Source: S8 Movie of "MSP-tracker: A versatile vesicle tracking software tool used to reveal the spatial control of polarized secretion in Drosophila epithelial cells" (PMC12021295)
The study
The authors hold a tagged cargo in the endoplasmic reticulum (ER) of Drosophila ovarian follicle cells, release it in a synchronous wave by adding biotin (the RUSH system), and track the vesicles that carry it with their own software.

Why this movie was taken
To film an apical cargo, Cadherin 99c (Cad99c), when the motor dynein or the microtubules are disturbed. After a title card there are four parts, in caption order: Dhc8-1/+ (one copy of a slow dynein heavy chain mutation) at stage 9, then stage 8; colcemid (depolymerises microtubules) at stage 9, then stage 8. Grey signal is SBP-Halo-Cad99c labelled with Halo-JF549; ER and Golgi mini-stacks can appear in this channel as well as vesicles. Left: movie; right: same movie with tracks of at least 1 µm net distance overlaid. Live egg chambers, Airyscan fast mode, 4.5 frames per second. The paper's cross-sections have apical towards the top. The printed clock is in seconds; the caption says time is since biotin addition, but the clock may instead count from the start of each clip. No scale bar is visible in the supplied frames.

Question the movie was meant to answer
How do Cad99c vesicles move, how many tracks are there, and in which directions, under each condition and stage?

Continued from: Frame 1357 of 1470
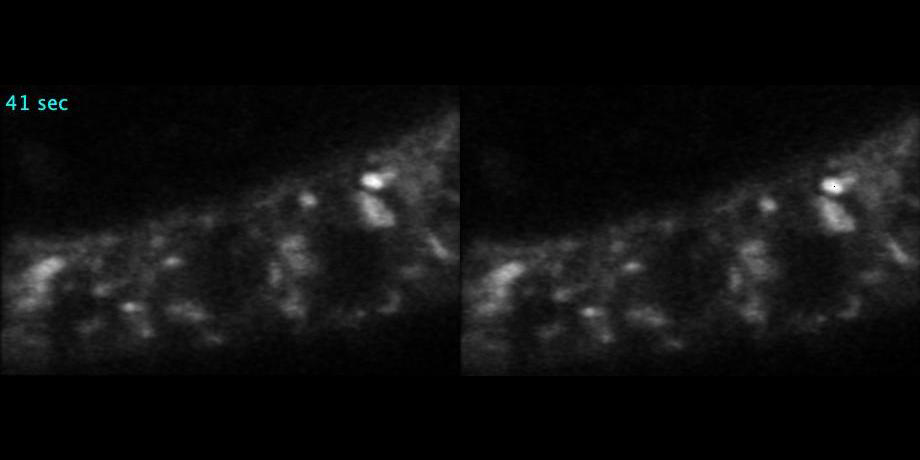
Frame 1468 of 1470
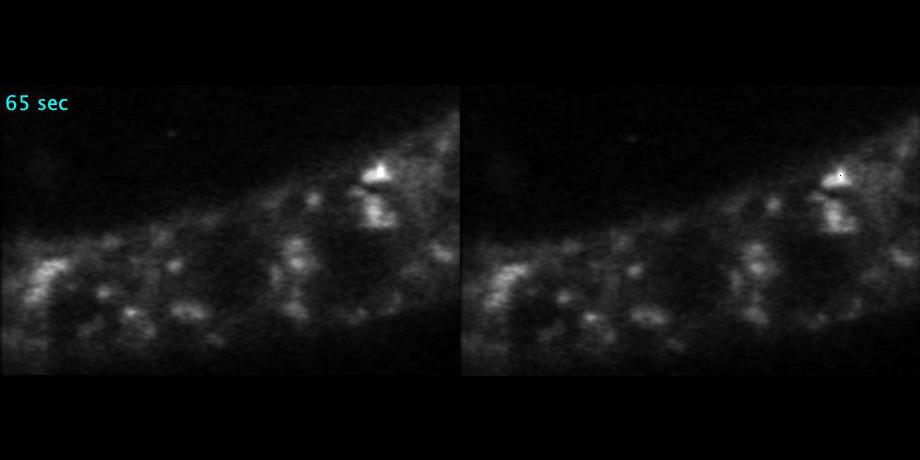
Cad99c carriers in these colcemid-treated stage 8 cells still mostly go nowhere: most puncta keep their places around the nuclei until the clip ends. Only two brief tracks appear. One, at 49-51 s, runs obliquely apically into the brightest body, and one, at 61-62 s apical to the left-hand nucleus, also has an apical component. They last only 1-2 s but make net progress, unlike confined wandering, so residual microtubules or actin are possible, as are a moving tubule of the body or tracking errors.

The probable Golgi bodies keep reshaping in place. The brightest grows an apical point by 61 s, its neighbour puts out a small arm from about 53 s, and a streak beside the right-hand nucleus shortens into a compact spot, through retraction or a focus change. The apical border gains no obvious Cad99c.

Across the four clips I count about 20 tracks in stage 9 Dhc8-1/+ cells, ten at stage 8, and after colcemid six at stage 9 and four at stage 8. The drop is clearest at stage 9, supporting microtubule-dependent transport. Whether the dynein mutation slows vesicles cannot be judged without a scale.

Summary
Follicle cells load Cad99c from the ER into scattered bodies, probably Golgi mini-stacks, then into carriers that must reach the apical membrane. In all four clips, cargo was already concentrated in these bodies at 0 s, so the clock starts with each clip, not with biotin; the study's wild-type movie behaves the same way, its clock restarting after cards that give 21, 29 or 39 min.

In stage 9 Dhc8-1/+ cells, carriers paused, reversed and ran both ways, with more basal than apical runs in the first 41 s; new runs after that were apical or sideways. Stage 8 Dhc8-1/+ cells made about half as many, including one along the apical cortex at about 47–54 s.

After colcemid, most puncta only jiggled. Stage 9 cells showed six brief tracks, all before 37 s, with no common direction. Stage 8 cells showed four short ones, at 1–14, 29–33, 49–51 and 61–62 s, all with an apical component. Large bodies kept reshaping throughout. The apical border never visibly gained Cad99c, but each clip lasts only about a minute.

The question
Stage 9 Dhc8-1/+ cells had about 20 tracks: roughly nine apical, eight basal and three sideways (frames 133–430). Stage 8 Dhc8-1/+ cells had ten: three apical, five basal, two sideways (frames 493–790). Colcemid left six at stage 9 (frames 853–1108) and four at stage 8 (frames 1171–1468).

In the wild-type movie I count about 23–27 tracks per stage 9 clip, apical outnumbering basal by about two to one or more, and about 11 at stage 8. The slow-dynein cells therefore keep a near-normal number of runs but show no apical bias, as weakened dynein predicts; one clip per condition is too few to be sure. Colcemid cuts the number about three- to fourfold at stage 9, so runs there probably need microtubules; the stage 8 drop is weaker evidence. Wild-type stage 9 cells at 29 and 39 min have a bright apical Cad99c line that the Dhc8-1/+ cells lack, but their time after biotin is not given. Speed cannot be compared, because no scale is shown.

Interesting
1. In stage 9 Dhc8-1/+ cells, one carrier ran basally beside the middle nucleus at 19–31 s, and another ran apically along almost the same line at 56–65 s. One microtubule or bundle probably serves both directions, so direction may depend on the motors on each carrier rather than on the path. The overlap is clear but is a single pair. Test by imaging carriers with labelled microtubules and a plus-end marker, in wild type and Dhc8-1/+.

2. Golgi-like bodies reshape and seem to coalesce after colcemid (stage 9, 20–27 s), one clump moving toward its neighbour. Local remodelling may not need a normal microtubule network, and could use actin or membrane tension. Reshaping is fairly sure; fusion is not, because focus could change. Test with a Golgi marker, fast volume imaging and actin inhibition.

3. One stage 8 Dhc8-1/+ carrier ran along the apical cortex at about 47–54 s, then jiggled until 66 s. In other work, Rab11 endosomes carrying Cad99C use dynein to approach the apical cortex and then need the actin motor myosin V for delivery (PMC4958304), so this may be a carrier waiting at that hand-over. It is one event, so confidence is low. Test by labelling Rab11, myosin V and exocyst, with a pH-sensitive cargo tag to detect fusion.

